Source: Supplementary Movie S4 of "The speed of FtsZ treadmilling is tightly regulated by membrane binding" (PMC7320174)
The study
The authors place purified E. coli FtsZ-YFP chimeras, each carrying its own membrane-targeting sequence (mts), on flat supported lipid bilayers. They alter the mts, the GTPase domain or the C-terminal linker and examine the effects on the organisation and dynamics of FtsZ on the membrane.

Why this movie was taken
It belongs to the part on changing the membrane anchor. Movies S3 and S4 are cited together for two variants, one with a doubled MinD mts and one with the mts of E. coli FtsA. By order of mention S4 is probably the FtsA-mts variant, but the caption does not say so. There are no cells: protein (0.5 µM) is on a bilayer of E. coli polar lipids with GTP and Mg2+. Single-panel greyscale TIRF; brighter means more FtsZ-YFP at or near the membrane. 101 frames, taken every 3 or 10 s (which one is not stated). No clock or scale bar is visible in the first and last frames.

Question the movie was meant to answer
How does FtsZ with this altered anchor arrange itself on the membrane, and does the pattern change over time?

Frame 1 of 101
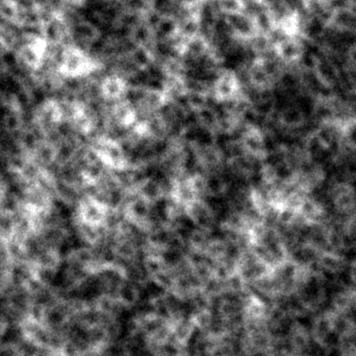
FtsZ, the bacterial relative of tubulin, has already assembled on the bilayer, and some of it is curved into rings. FtsZ subunits bind GTP and join head to tail into thin filaments; hydrolysis at the subunit interfaces then weakens those contacts. With net growth at one end and loss at the other, filaments treadmill, so a pattern can travel while each subunit stays put. In the cell, FtsA and ZipA tether FtsZ to the membrane. Here each chimera carries its own anchor, probably FtsA's amphipathic helix in this movie, so the experiment asks how the anchor alone shapes the assembly. Attachment strength should set how much protein gathers at the surface, and so how often filaments meet, align and bend together.

FtsZ-YFP is spread unevenly through a tangled mesh, with several compact rings around darker centres and some dense patches, one of them enclosing a small hole. Many fainter loops suggest that curvature is common, though some could be chance gaps in the mesh. Each ring is probably several overlapping filaments, too fine to resolve here. In earlier work with FtsZ-YFP-mts, similar rings were treadmilling vortices; a single frame cannot show whether these rotate, or whether the pattern is still filling in.

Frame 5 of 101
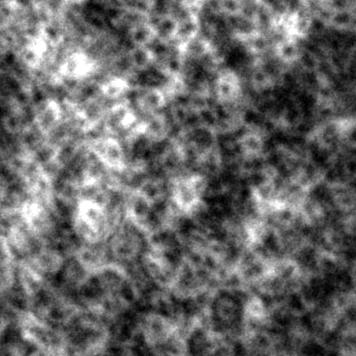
The rings hold their places while the FtsZ within them is redistributed, as expected if each is a steady-state assembly that keeps exchanging subunits. Several of the brightest rings keep their dark centres throughout, but FtsZ-YFP shifts around their rims: one nearly even ring becomes heavier along one side, and in a looped pair of arcs the dense lower arm fades while the rest closes more evenly around the hole. Elsewhere a curved strand has rounded into a small ring, and a diffuse patch now shows a clearer hollow, so filaments are still bending and joining.

Only 12 or 40 s have passed, depending on the frame interval. In earlier work FtsZ subunits stayed in such rings for about 11.5 s (PMC5979038), so these rings probably outlive many of their subunits. Treadmilling would explain the moving rim density, but so few frames cannot establish a direction; filaments landing and detaching unevenly would look similar. FtsZ-YFP also rises by about 15% over the left half of the membrane and hardly at all over the right. Protein may be gathering unevenly there, although illumination or focus could do the same.

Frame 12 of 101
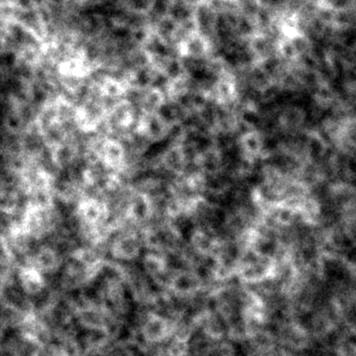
FtsZ is remodelling the pattern ring by ring while its subunits treadmill: some assemblies last, others come apart and new ones form, with no clear change in the overall amount at the membrane. The dense ring cluster near the middle thins until only fragments remain, so losing filaments there outpaced gaining them. Meanwhile a faint ring to its upper right gains a distinct rim around a dark centre, protein gathers around a gap already open in the patch at right, and a dark gap lower down partly fills. One persistent ring loses its elongated outline and becomes rounder, probably as filaments trailing off it detach or are drawn into its curve.

Near that ring, a broad gap narrows to a straight slit, perhaps because filaments have extended alongside it; not all the protein is curling into circles. Ring lifetime therefore varies, probably with how many overlapping filaments support each one. Denser and thinner stretches of rim now move clockwise in most small rings (46 of 55), including the faint one that sharpens. Uneven landing alone would favour neither direction. Earlier FtsZ-YFP rings anchored through the C-terminus also turned clockwise, and needed GTP hydrolysis to do so (PMC5979038).

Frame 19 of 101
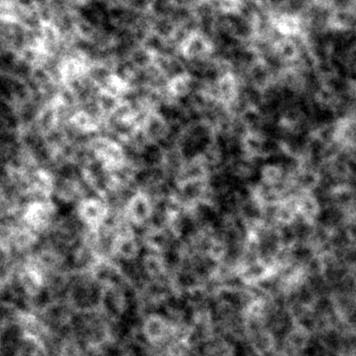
FtsZ keeps rebuilding its rings at different rates, and a ring's recent history does not settle its fate. The compact ring left of centre keeps its dark middle and an almost even rim, while the elongated loop beside it gathers FtsZ-YFP into a bright, closed rim. Near the top, a ring weighted to one side evens out, and a new one condenses just below it. Meanwhile, the ring in the right-hand patch dissolves, a small one appears above it, and the isolated ring right of centre breaks into pieces.

Filaments probably keep joining closed rims faster than they leave, whereas thinly supported rings lose continuity when a few detach. The dense patch at upper left thins and partly hollows, so density alone does not preserve an assembly. The straight slit breaks into rounded gaps, so any filament alignment beside it was brief. Rim density still travels mostly clockwise (42 of 60 small rings), even in the isolated ring as it breaks up, so treadmilling does not by itself keep a ring whole.

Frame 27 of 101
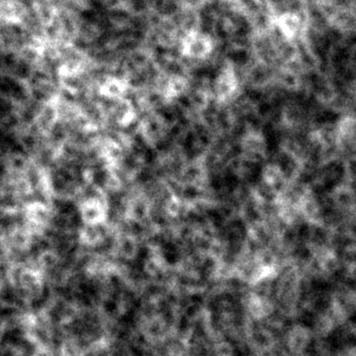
FtsZ is now turning dense patches into rings, while some well-formed rings lose protein. In the upper left, a compact patch spreads slightly and develops a dark centre that stays open, leaving a thick-rimmed ring; the bright patch near the upper right also hollows. Filaments in such patches were probably already curved and overlapping, and as they lengthen or slide outward the hole becomes wide enough to resolve; loss of filaments from the middle would look similar.

The compact ring left of centre and the one near the top both gain FtsZ-YFP around their rims. The elongated loop beside the former fades to a weak outline, however, so my suggestion that closed rims keep gaining filaments was too general: closure does not protect a ring. The large loop above them also breaks up, and the ring near the bottom thins. Neighbours gain and lose protein together, which points to local turnover rather than a membrane-wide change. Small rings still turn mostly clockwise (46 of 66), so rings form and fail while their filaments keep treadmilling.

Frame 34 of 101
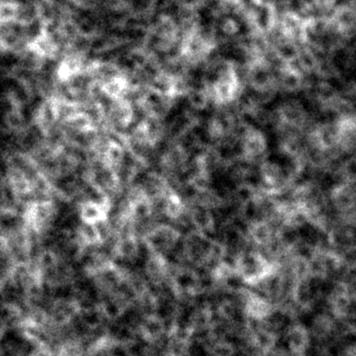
FtsZ dismantles some of its strongest rings while keeping others, so high density gives a ring no lasting protection. The ring near the top stays bright at first, then loses FtsZ-YFP around its whole rim and ends as a diffuse patch; the nearby upper-right patch spreads and dims. This happens over several frames, probably a few rounds of subunit turnover, as expected if departing filaments are not fully replaced. The compact ring left of centre keeps its dark middle and bright rim, so its gains still match its losses.

The hole I described as staying open in the upper-left ring narrows as the ring becomes angular, and its rim then fades unevenly. Filaments may be crossing the centre, or the ring may be losing its shared curvature. Elsewhere, a short dense bar at lower right becomes a cup around a dark gap, and a small ring clears near the top. Filaments bending or joining would explain both. Overall coverage looks similar. Small rings still turn mostly clockwise (32 of 46), and the compact ring left of centre is among them, so it probably holds its shape while its filaments treadmill.

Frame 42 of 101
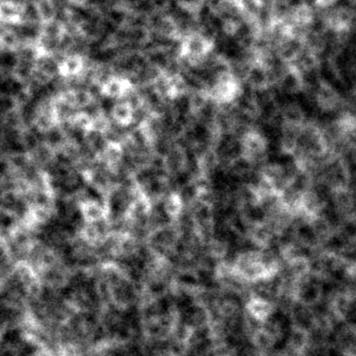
FtsZ is rebuilding compact rings from diffuse protein, so a collapsed ring can leave material that probably seeds another. The patch near the top reopens around a dark centre, roughly where a strong ring had dissolved. Dense patches in the upper left and at lower right hollow too, while an open, one-sided loop just below the upper-left group tightens into a small ring with a more complete rim. These rings reach similar sizes, which fits a preferred filament curvature more than random gaps.

Other assemblies go the opposite way. The upper-right cup fills into a dense patch, the lower-right cup flattens into a slab with only a small hollow, and the durable ring left of centre keeps its hole but loses FtsZ-YFP from its rim, so its losses now exceed its gains.

In the tightening loop, the densest part of the rim shifts clockwise from the right side toward the bottom and left, by roughly 20° per frame. Most small rings share that direction (39 of 50), which favours treadmilling, because uneven exchange would have no preferred direction.

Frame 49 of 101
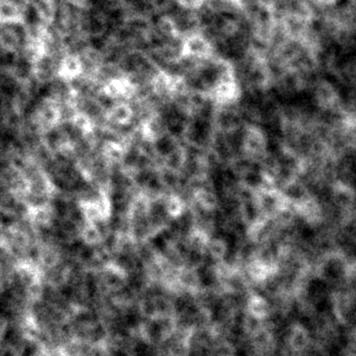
FtsZ is gathering a broad patch into a more compact assembly, and this one passes through a ring stage without holding it. The wide slab at lower right first loses protein from its left side, then its remaining dense part rounds up around a dark centre, which soon fills in again. Filaments there probably curved together briefly, then others landed across the middle or the shared curvature was lost. Similarly, the durable ring left of centre ends as an angular patch with one straight side, and an upper-left ring loses its hole.

Several assemblies of similar size do keep their holes: the top ring stays open although its rim remains heaviest at the lower left, the lower-right ring persists, and an elongated one near the centre becomes rounder. A faint small ring also appears near the bottom right. Yet a short straight strand lasts for several frames near the centre, and a thick arc at upper right borders a much wider gap, so compact curvature is only one arrangement these filaments adopt. Clockwise movement of rim density continues in a smaller majority of small rings (26 of 41).

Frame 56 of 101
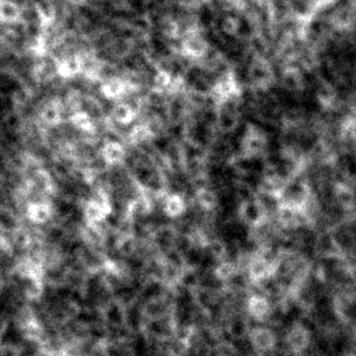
FtsZ is again closing small rings, and the wide arc at upper right shows the opposite fate: its outer limb fades early, the gap it bordered shrinks, and the protein ends up in a compact angular patch. The long arc probably lost filaments faster than they were replaced, or was drawn into the patch.

In the left-central cluster, a top-heavy arc flickers through partial shapes for several frames, then closes into a small, even ring, as if scattered curved filaments finally covered the whole rim. The rings near the centre and at far left brighten around open holes, and fainter rings appear right of centre and near the bottom right. The top ring dims and blurs.

A neighbouring ring in that cluster becomes heavier at its lower right and stays so for several frames, which suggests uneven filament loading. Fainter stretches of its rim nevertheless move clockwise, as they do in most small rings (25 of 38), so filaments probably treadmill past a thicker region that stays put. A straight strand near the centre strengthens, then weakens, so straight bundles also turn over.

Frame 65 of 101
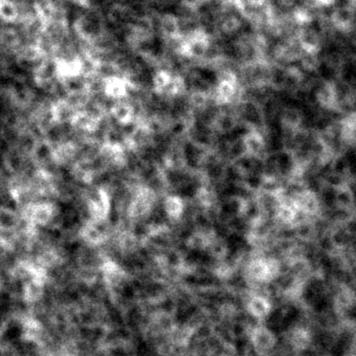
FtsZ is converting compact patches into rings while dissolving rings that looked complete. The angular patch right of the top-centre group rounds up and opens a dark centre, ending as a small, nearly closed ring, and the lower-right ring clears its hole. The top ring first collapses into a branched patch, then reopens around a gap. Filaments probably remained there and regained a shared curvature, though a new set could have assembled in the same place.

The even ring that had just closed in the left-central cluster loses its rim within a few frames and ends as a diffuse patch, so completing the circle did not stabilise it. An upper-left ring instead gains FtsZ-YFP until its hole disappears. Left of centre, a dense patch narrows into a curved band, while a forked strand at upper right shrinks to a compact spot.

The neighbouring lopsided ring stays heaviest at its lower right, again favouring sustained uneven loading, while weaker bands continue clockwise around its rim. Most small rings share that direction (21 of 31), so a fixed heavy side does not mean the filaments have stopped treadmilling.

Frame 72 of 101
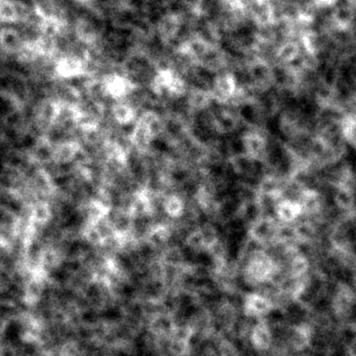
FtsZ is extending a straight bundle from a ring at the left edge, so straight and curved filaments can share one assembly. The ring's left side sharpens into a strand, which lasts several frames and lengthens until it meets the patch below, while a small loop remains at its upper end. Filaments probably aligned along the ring's edge and grew or annealed there; new filaments landing in line would look the same.

Nearby, an oval patch opens into an arch with two limbs and an open base, then loses its outline before closing into a ring. The curved band beside it frays into a branched patch, so neither bend was stable.

The compact ring near the centre persists with a clearer hole, and a diffuse patch at right condenses into a bright ring. Two upper rings instead fill in as they gain FtsZ-YFP, perhaps because extra filaments cover their centres. The clockwise tendency is weaker here (24 of 38 small rings), and straight bundles cannot reveal it.

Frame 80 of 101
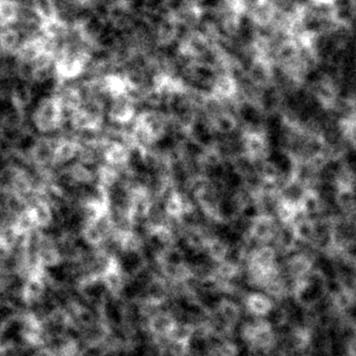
FtsZ is taking its straight bundle at the left edge apart while drawing out another strand near the left-central cluster. The first fades within a few frames, but the small loop at its upper end survives and gains FtsZ-YFP on its lower left, so bundle and ring turn over separately although they were joined. In the cluster, a dense patch extends a thin strand that reaches the protein above it and persists; filaments probably grew or annealed there, though others landing in line would look alike. Beside it, the failed arch closes into a small ring, then reopens at its base.

Farther up, a broken arc closes into an unusually wide oval ring, which weakens the idea of one tightly preferred curvature. The lower-right ring evens its rim, and the compact ring near the centre keeps its hole but becomes heavier at its top, whereas the bright ring at right loses its clear hole. A small ring in the upper left becomes heavier on its right and stays so, suggesting uneven loading. Most small rings still turn clockwise (22 of 31), so treadmilling continues as rings and strands replace each other without one form taking over.

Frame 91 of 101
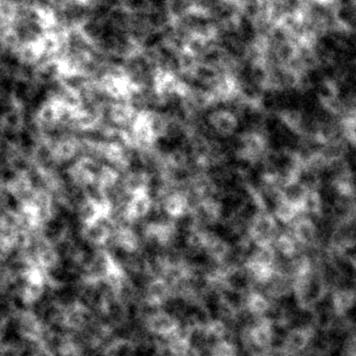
FtsZ is dismantling the thin strand in the left-central cluster while closing new rings, so straight links again prove temporary. The strand first lengthens into the protein above it, then thins and breaks, leaving an angular patch at its base; filaments along it probably detached faster than others replaced them. Beside it, an arch closes around a dark centre, whereas the compact ring near the centre keeps its hole at first and then nearly fills in.

Right of the upper centre, a faint ring gains a complete rim while its surroundings darken. Nearby filaments may have been drawn into it, or simply detached. The bright lower-right ring fades to a diffuse patch, and the wide oval ring shrinks to a small hole beside dense protein, so its unusual width did not last. A small upper-left ring stays heaviest on its lower right for several frames, then evens out as it dims. Meanwhile, a chevron of FtsZ persists before filling into a compact mass. Small rings still turn mainly clockwise (23 of 30), so these gains and losses occur within a pattern that keeps treadmilling.

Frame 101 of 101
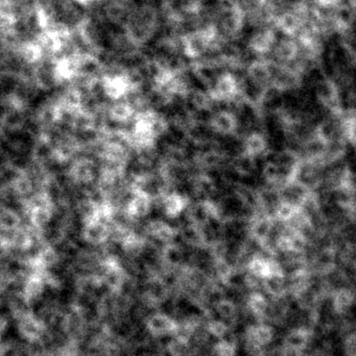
FtsZ is still making and unmaking rings as the movie ends, with no sign of settling into one stable form. Right of the upper centre, a diffuse patch tightens into a small ring beside the faint one that had just closed, which keeps its rim while its hole stays clear. Left of centre, two neighbouring small patches round into rings within a few frames, then blur into a diffuse column, while the narrow dark channel above them fills in. Filaments probably lost their shared curvature there as others landed between them.

Two dense upper-left patches show only small, off-centre hollows that never widen, so heavy loading does not readily open into a ring. The short wedge-shaped strand at lower left also softens, as earlier strands did.

Altogether, this anchor supports a dense, patchy mesh of short-lived rings whose arrangement keeps changing with little net gain or loss of protein. Small rings have turned mostly clockwise through much of the movie, as GTP-driven treadmilling would produce, though too few can be followed in these last frames to show it separately. The anchor's specific effect needs comparison with the other variants.

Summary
FtsZ-YFP binds GTP and joins into thin filaments held on the bilayer by its own anchor, probably FtsA's amphipathic helix. In other work, GTP hydrolysis lets such filaments lose subunits, treadmill and exchange with the solution. The 101 frames span 300 or 1000 s, depending on the interval.

A patchy mesh with small rings was already present at frame 1. FtsZ-YFP over the left half rose by about 20% by frame 11, then largely fell back. By frame 19 (54 or 180 s) some rings had evened out while others had broken up. By frame 49 (144 or 480 s) the durable ring left of centre had become an angular patch, while the top and central rings had clear holes. By frame 72 (213 or 710 s) a straight bundle ran from a ring at the left edge, and two upper-left assemblies had filled in. New rings coexisted with dense patches at frame 101. Throughout, density around the small rings moved mostly clockwise. FtsZ thus kept rebuilding the pattern without a lasting overall trend, probably through treadmilling, filament turnover and bending.

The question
The movie answers this largely. FtsZ with this anchor forms a crowded, uneven mesh containing many small rings, dense patches and occasional short straight strands. Frames 1, 19, 49, 72 and 101 all show this mixture, so its general character persists while individual structures change. Frames 49 and 72 best show rings beside straighter assemblies.

The small rings behave as vortices: rim density moves clockwise in about two thirds to four fifths of them in most intervals, roughly 10–20° per frame in those that can be followed. That is 3–7°/s at 3 s per frame or 1–2°/s at 10 s. Earlier FtsZ-YFP-mts rings turned clockwise at 3.9°/s (PMC5979038), which fits the shorter interval better without settling it. The widest loops show no preferred direction, so many are probably gaps in the mesh. Movies S2 and S3 also lean clockwise, whereas Movie S1 shows no preference and its pattern changes much less.

The pattern had formed before recording began, so its assembly is not shown. The variant's identity is inferred, and the anchor's specific effect needs matched movies with known anchors.

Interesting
1. FtsZ repeatedly occupies some sites, including the top ring, the central ring from frame 49 and the upper-left patches, while an upper-right area stays sparse. Leftover filaments may seed new rings, or the bilayer may vary locally. I am fairly sure of the recurrence, not its cause. Imaging a lipid dye, then removing and re-adding FtsZ, would separate these.

2. Rings and filled patches interconvert: the upper-left ring of frame 1 is an almost solid patch at frames 72 and 101. Filaments may cross the centre, or the membrane may deform beneath them. I am confident of the change but unsure of its structure. Super-resolution imaging with a membrane marker would help.

3. A ring can stay heavier on one side while weaker bands move clockwise around it, as in the left-central cluster around frames 49 to 72. Filaments probably treadmill past a thicker, fixed region. I am confident of the shared direction, moderately so of this explanation. Faster imaging with sparse single-molecule labelling, compared with a GTPase-deficient version of the same construct, would test it.

